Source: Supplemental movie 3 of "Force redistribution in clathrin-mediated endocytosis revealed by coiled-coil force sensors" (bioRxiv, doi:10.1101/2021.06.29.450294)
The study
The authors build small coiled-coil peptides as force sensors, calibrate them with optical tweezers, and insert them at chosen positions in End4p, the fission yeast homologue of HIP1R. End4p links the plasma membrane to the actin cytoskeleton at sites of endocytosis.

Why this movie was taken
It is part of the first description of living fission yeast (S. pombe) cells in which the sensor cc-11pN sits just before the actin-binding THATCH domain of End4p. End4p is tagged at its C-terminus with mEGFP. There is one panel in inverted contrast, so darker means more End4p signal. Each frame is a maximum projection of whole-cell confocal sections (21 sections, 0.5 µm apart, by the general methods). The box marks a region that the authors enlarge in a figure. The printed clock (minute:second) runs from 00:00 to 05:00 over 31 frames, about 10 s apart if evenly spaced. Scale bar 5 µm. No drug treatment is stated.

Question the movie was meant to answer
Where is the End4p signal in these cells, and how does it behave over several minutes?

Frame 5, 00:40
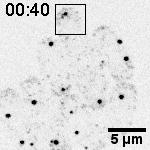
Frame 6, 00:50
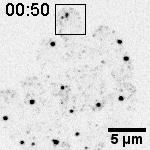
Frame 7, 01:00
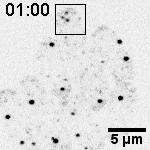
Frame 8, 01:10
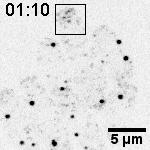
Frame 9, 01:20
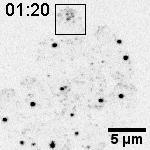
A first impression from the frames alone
A dense End4p body stretches, becomes two spots and then breaks into many weak ones. Seen: one spot stays compact from 00:00 to 00:40, is elongated at 00:50, is replaced by separated spots at 01:00 and by several weak puncta at 01:10-01:20. Per the notes, the summed signal in the box hardly changes while this happens. Every other large body stays compact over the same interval, so the event is local to this cell end. Inference: an End4p assembly may be pulled apart or fragmented, possibly by actin at a growing tip, which would mean the bodies can still bear or receive force. Overlapping bodies separating in depth, or patch turnover hiding the change, remain possible.

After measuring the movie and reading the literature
Boxed End4p condensate splits, scatters, then re-forms
At one cell end, one bright cluster of the endocytic protein End4p gives way to three or four weaker spots within about 40 seconds and a bright spot then returns; the authors already print this same event as their example of condensate fission.

End4p with the cc-11pN sensor before its actin-binding domain collects in long-lived dense condensates. The first reader saw one, in the boxed cell end, stretch, split and break up between 00:40 and 01:20. What would settle this, namely z-stacks, faster images and an actin marker, is not available.

The break-up is in the pixels, once. The brightest spot loses about half of its bleach-corrected peak and integrated signal by 01:10-01:20; clipping in the first frames makes this an underestimate. Three spots stand at 01:00, and three to four weaker ones follow, brighter than nearly all small puncta in the field. None of ten other full-length tracks in this movie breaks up, although one body has a faint satellite on and off.

The description needs correction. A neighbour is present from 00:00 and the main region is already oblong; at 00:50 its shape is within the reference range, so stretching is not established. The event also does not end in fragments: a bright spot returns at 01:30-01:50, and two condensates stand by 02:00. Punctate signal varies by roughly a fifth, about as much as around unaffected bodies, which agrees with conserved material but does not prove it.

I favour true scattering and re-gathering of a condensate, or of a touching pair, at about 55%. Simple separation of touching bodies (20%) and movement through the stack (15%) remain. Against movement, fast bodies elsewhere did not dim, and a simulation with assumed timing needed 1.2 um/s and a 10 s stack. For it, single-frame dips recur in the same cell end. Actin pulling, a growing tip and force on the condensate are untested.

The second movie of the construct shows fusion and no splitting. Wild-type cells lack comparable bodies and cannot test it.

The event is already published. Fig. 1h, lower row, matches frames 5-14 rotated by 90 degrees, captioned as fission into two; Fig. S2c prints the sequence with its arrow at 01:00. Figs 2, 3 and S5 measure condensate size and number, not splitting. The nearest independent work is on Ede1 condensates in budding yeast, where Abp1 was present at every apparent fission, one video shows fission then fusion, and actin force is proposed.

What remains is small: the printed example of 'one into two' passes through a several-spot phase that the passages I read do not mention.

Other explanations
Probabilities sum to about 100% with the best explanation.

1. Bodies already touching that only move apart, with no break-up, 20%. For: neighbour and oblong shape from 00:00. Against: separation alone does not predict that all spots drop to about half of the former peak and one regains full brightness. Needs z-stack; not runnable.

2. Movement in z or during the stack, with other bodies coming into view, 15%. For: dips at 03:50 (257 to 184 to 275) and 04:20 (278 to 217 to 283) in this same cell end. Against: the main dip lasts 20-40 s; 35 body steps of 3-9 px elsewhere never take the peak below 0.92 of the local median. A simulation gives three or more spots in 58% of runs at 1.2 um/s with a 10 s stack and in at most 0.5% otherwise; stack timing, blur and straight motion were assumed.

3. A body dissolving while patch turnover fills the box, 8%. Against: the spots exceed field puncta. One channel cannot exclude it.

4. Bleaching, display scaling or repeated frames, 2%. Against: other bodies keep their shape and decline smoothly in the same frames.

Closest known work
Source preprint 10.1101/2021.06.29.450294 (opened): the same event in the same frames, called fission. Only the several-spot phase and the return are left undescribed.

PMC9064294 (passages opened), nearest independent paper: Ede1 condensates in budding yeast undergo apparent fission and fusion. Abp1 was present whenever apparent fission occurred, one video shows fission and subsequent fusion, and actin force is proposed. Different species and protein.

PMC6624021 (passages opened): LAT condensates elongate along actin filaments in vitro; no splitting in the passages read.

PMC13615978 (passages opened): droplets of Sla2, the End4p homologue, in vitro; no fragmentation in the passages read.

Left as new: at most, that this one printed fission passes through a several-spot phase before a bright body returns.

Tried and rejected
First box sum included the drawn frame and was discarded. Full-field tracking in movie 2 followed the box lines and was replaced. Apparent loss of movie 2 tip bodies was a crop edge. One peak dip to 0.56 near (52,142) is a small satellite by a large body, with uncertain linking. Total box signal was rejected as a conservation test. A scatter test in five control windows could not separate conservation from replacement. Early stretching was not supported by shape measurement.

